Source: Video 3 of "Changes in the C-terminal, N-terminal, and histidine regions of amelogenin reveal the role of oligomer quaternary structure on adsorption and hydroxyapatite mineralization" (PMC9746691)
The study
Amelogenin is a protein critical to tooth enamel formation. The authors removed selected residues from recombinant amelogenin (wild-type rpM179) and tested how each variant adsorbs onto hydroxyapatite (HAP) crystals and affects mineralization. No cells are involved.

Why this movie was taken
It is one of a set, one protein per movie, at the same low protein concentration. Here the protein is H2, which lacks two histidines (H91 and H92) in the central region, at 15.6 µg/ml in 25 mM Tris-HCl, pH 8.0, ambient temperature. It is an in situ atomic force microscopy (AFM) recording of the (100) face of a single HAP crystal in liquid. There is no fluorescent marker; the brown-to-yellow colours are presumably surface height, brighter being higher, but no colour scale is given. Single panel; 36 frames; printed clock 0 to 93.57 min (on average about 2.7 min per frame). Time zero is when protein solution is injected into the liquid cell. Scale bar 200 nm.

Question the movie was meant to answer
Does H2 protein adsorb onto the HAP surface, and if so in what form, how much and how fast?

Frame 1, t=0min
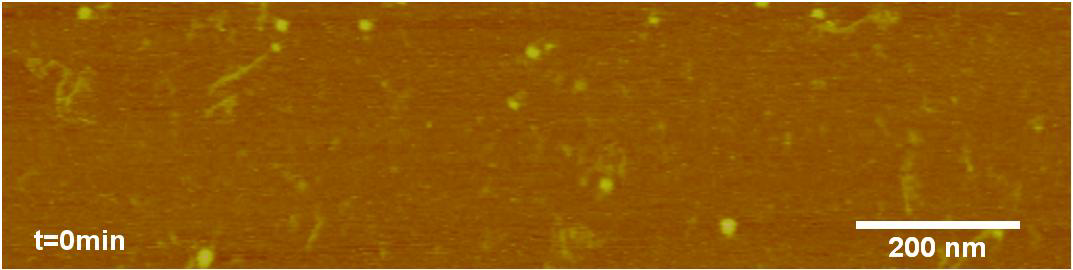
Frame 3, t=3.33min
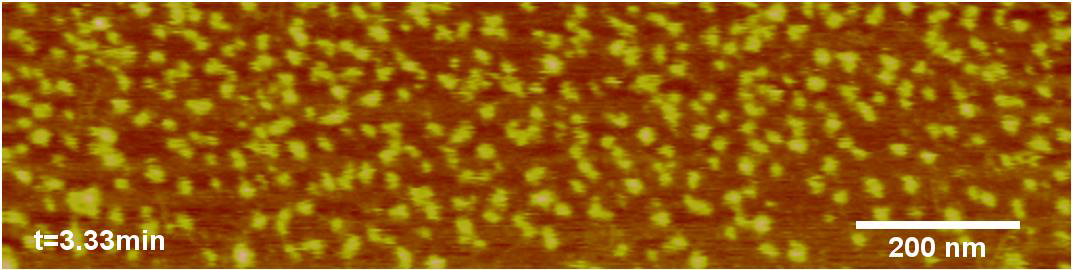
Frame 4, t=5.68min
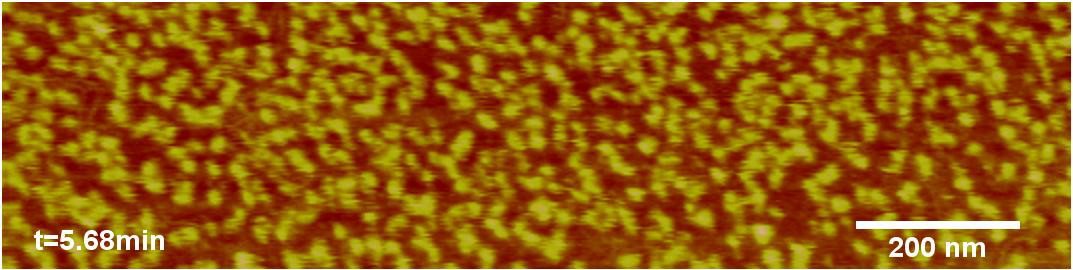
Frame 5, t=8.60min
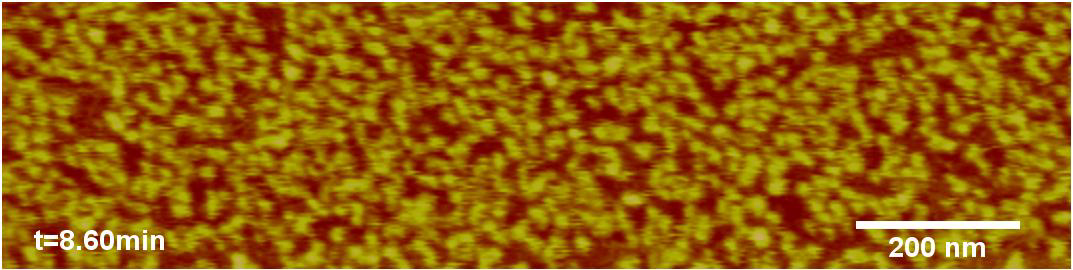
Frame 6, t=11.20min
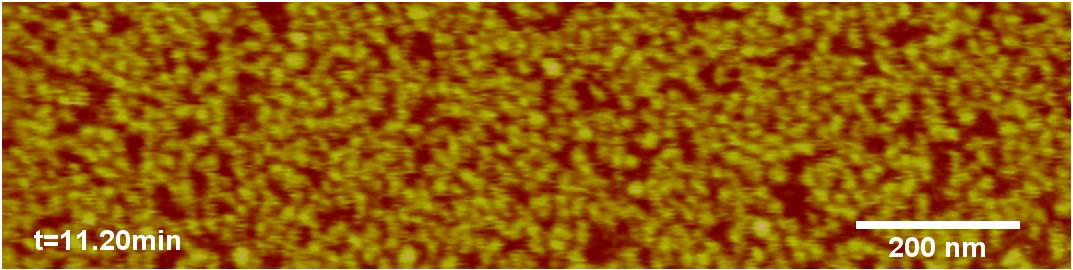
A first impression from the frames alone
Strands present before loading mark where H2 stays absent or unstable for more than 90 minutes. Frames: thin, low, sinuous strands up to about 100 nm long lie on the otherwise flat face at 0 and 0.88 min. The later far-left, slanted, mid-strip, lower-edge and scale-bar vacancies lie over them after allowing for drift. These sites partly fill and then reopen in the same place, so the surface keeps a memory of the strands after they are buried. The background mentions no strands. Inference: adsorbed polymer or carry-over protein may mask calcium or phosphate sites, the mineral beneath may differ, or H2 may bind on the strands but be easily removed by the tip. A low strand that resists H2 would be a small natural map of what this variant needs in order to bind.

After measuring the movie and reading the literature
Faint strands on a crystal hinder protein settling
On one crystal, faint strands about half a nanometre high that were there beforehand marked places where an enamel protein settled poorly, and at about a third of the strand pieces the holes lasted an hour or more.

This rests on one movie of one crystal, and it does not repeat clearly in any of five others. The tests that would identify the strands, a chemical map or a polylysine-free crystal, cannot be run from the files.

Before H2 arrives, the face carries faint sinuous strands about 0.5 nm high, against 2.6 nm for H2 oligomers. The first reader proposed that they mark where H2 later stays away. Pooled, that is right. I drew the strand mask from frame 1 alone and moved it by drift measured independently. Strand pixels were vacant in 17%, 28% and 19% of cases in early, middle and late frames, against 5% by chance; none of 2,000 random placements reached this in any window. A blind search over shifts found its only strong peak at about the same drift.

Piece by piece the claim narrows. Only 12 of 29 strand pieces are individually vacant in the middle frames and 11 late, where chance gives about 1.5. Of the five named sites, three hold clearly, the slanted strand holds only towards its lower end, and the strand above the scale bar fails. The reported reopening is doubtful, since sites change together in poorly registered frames.

Hindrance starts with loading. At 3.33 min 9% of strand pixels were among the tallest quarter, against 25% just beside them. Gaps on strands then outlast others: vacant in 0.77 against 0.32 of middle frames, 10 gaps against 49.

What is seen is coincidence in space; the mechanism is inferred. An adsorbed chain covering apatite sites fits best. The supplement says crystals were mounted on poly-L-lysine, and a similar strand in the wild-type movie seems to arrive between two scans (by eye). Against this, plain polylysine on mica increases protein binding, H2 is net negative, and strand pixels no longer stand above their surroundings at 8.6 min. Tip sweeping of loosely held H2 and a mineral ridge remain possible.

In other movies, the single wild-type strand is inconclusive, and SEKR patches show no early exclusion. Nothing here ties the effect to the missing histidines.

The paper prints the strands in Fig. S2C as bare surface and the gaps in Fig. 2C; Fig. S3C shows another H2 field without strands. I found no passage linking strands to gaps. The nearest paper opened, PMC6964798, already shows preadsorbed polymer steering protein binding. What is left as new is a small spatial match, of practical use mainly as a warning about crystal preparation.

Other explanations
1. Chance overlap or drift error: under 1% for the pooled effect (0 of 2,000 at the independent shift).
2. Tip or feedback halo beside tall particles: about 5% as main cause. Could add to top-left gaps; but tall particles were masked, and piece (221,107) without one shows 0.20, 0.61, 0.36.
3. H2 lands on strands but is swept off or leaves: about 25%. For: variable filling. Against: depletion already at 3.33 min; scans 2.7 min apart cannot see landings between them.
4. Mineral ridge, step or defect: about 20%. For: steps exist in Videos 4, 5, 9. Against: loose loops, sub-nm height, apparent arrival in Video 1.
5. Identity other than poly-L-lysine (carry-over amelogenin, other contaminant): about 40%; not separable here.
6. Dependence on the missing H91/H92: about 5%; untested, and no movie opened has enough strands at high coverage.

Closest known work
PMC9746691 (source, opened): prints strands (Fig. S2C) and gaps (Fig. 2C) separately, does not connect them.
PMC6964798 (opened, passages around keywords): nearest independent paper; preadsorbed PLL-PEG on mica limits streptavidin binding seen by AFM. Same: a preadsorbed polymer sets where protein sits. Differs: mica, engineered PEG layer, and plain PLL raises binding.
PMC8124256 (not opened, abstract only): random sequential adsorption coverage of myoglobin; ordinary leftover gaps.
Tao et al. 2015 and 2019, cited for methods, were not found in the open search and could mention strands.
Left as new: only the spatial match of strands to lasting gaps in one H2 movie.

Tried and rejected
First registration of frame 1 to 2 locked onto labels (60,0); redone with wider masks. The first null test used the scan-selected shift (5,20) and had a thin late margin; repeated at the independent shift. Lowest-5% vacancy is blind in frames 3-4 (0.008 vs 0.053 in frame 3), so oligomer coverage was used. Vacancy depth after frame 6 is uninformative because off-strand 'vacancies' are crevices and low colours clip. Video 1 test underpowered and imperfectly registered. Video 5 islands rejected as control since their own height counts as coverage. Five searches on related ideas gave no direct match. Not possible here: chemical or adhesion map, repeat on a recleaned crystal, deliberate poly-L-lysine.

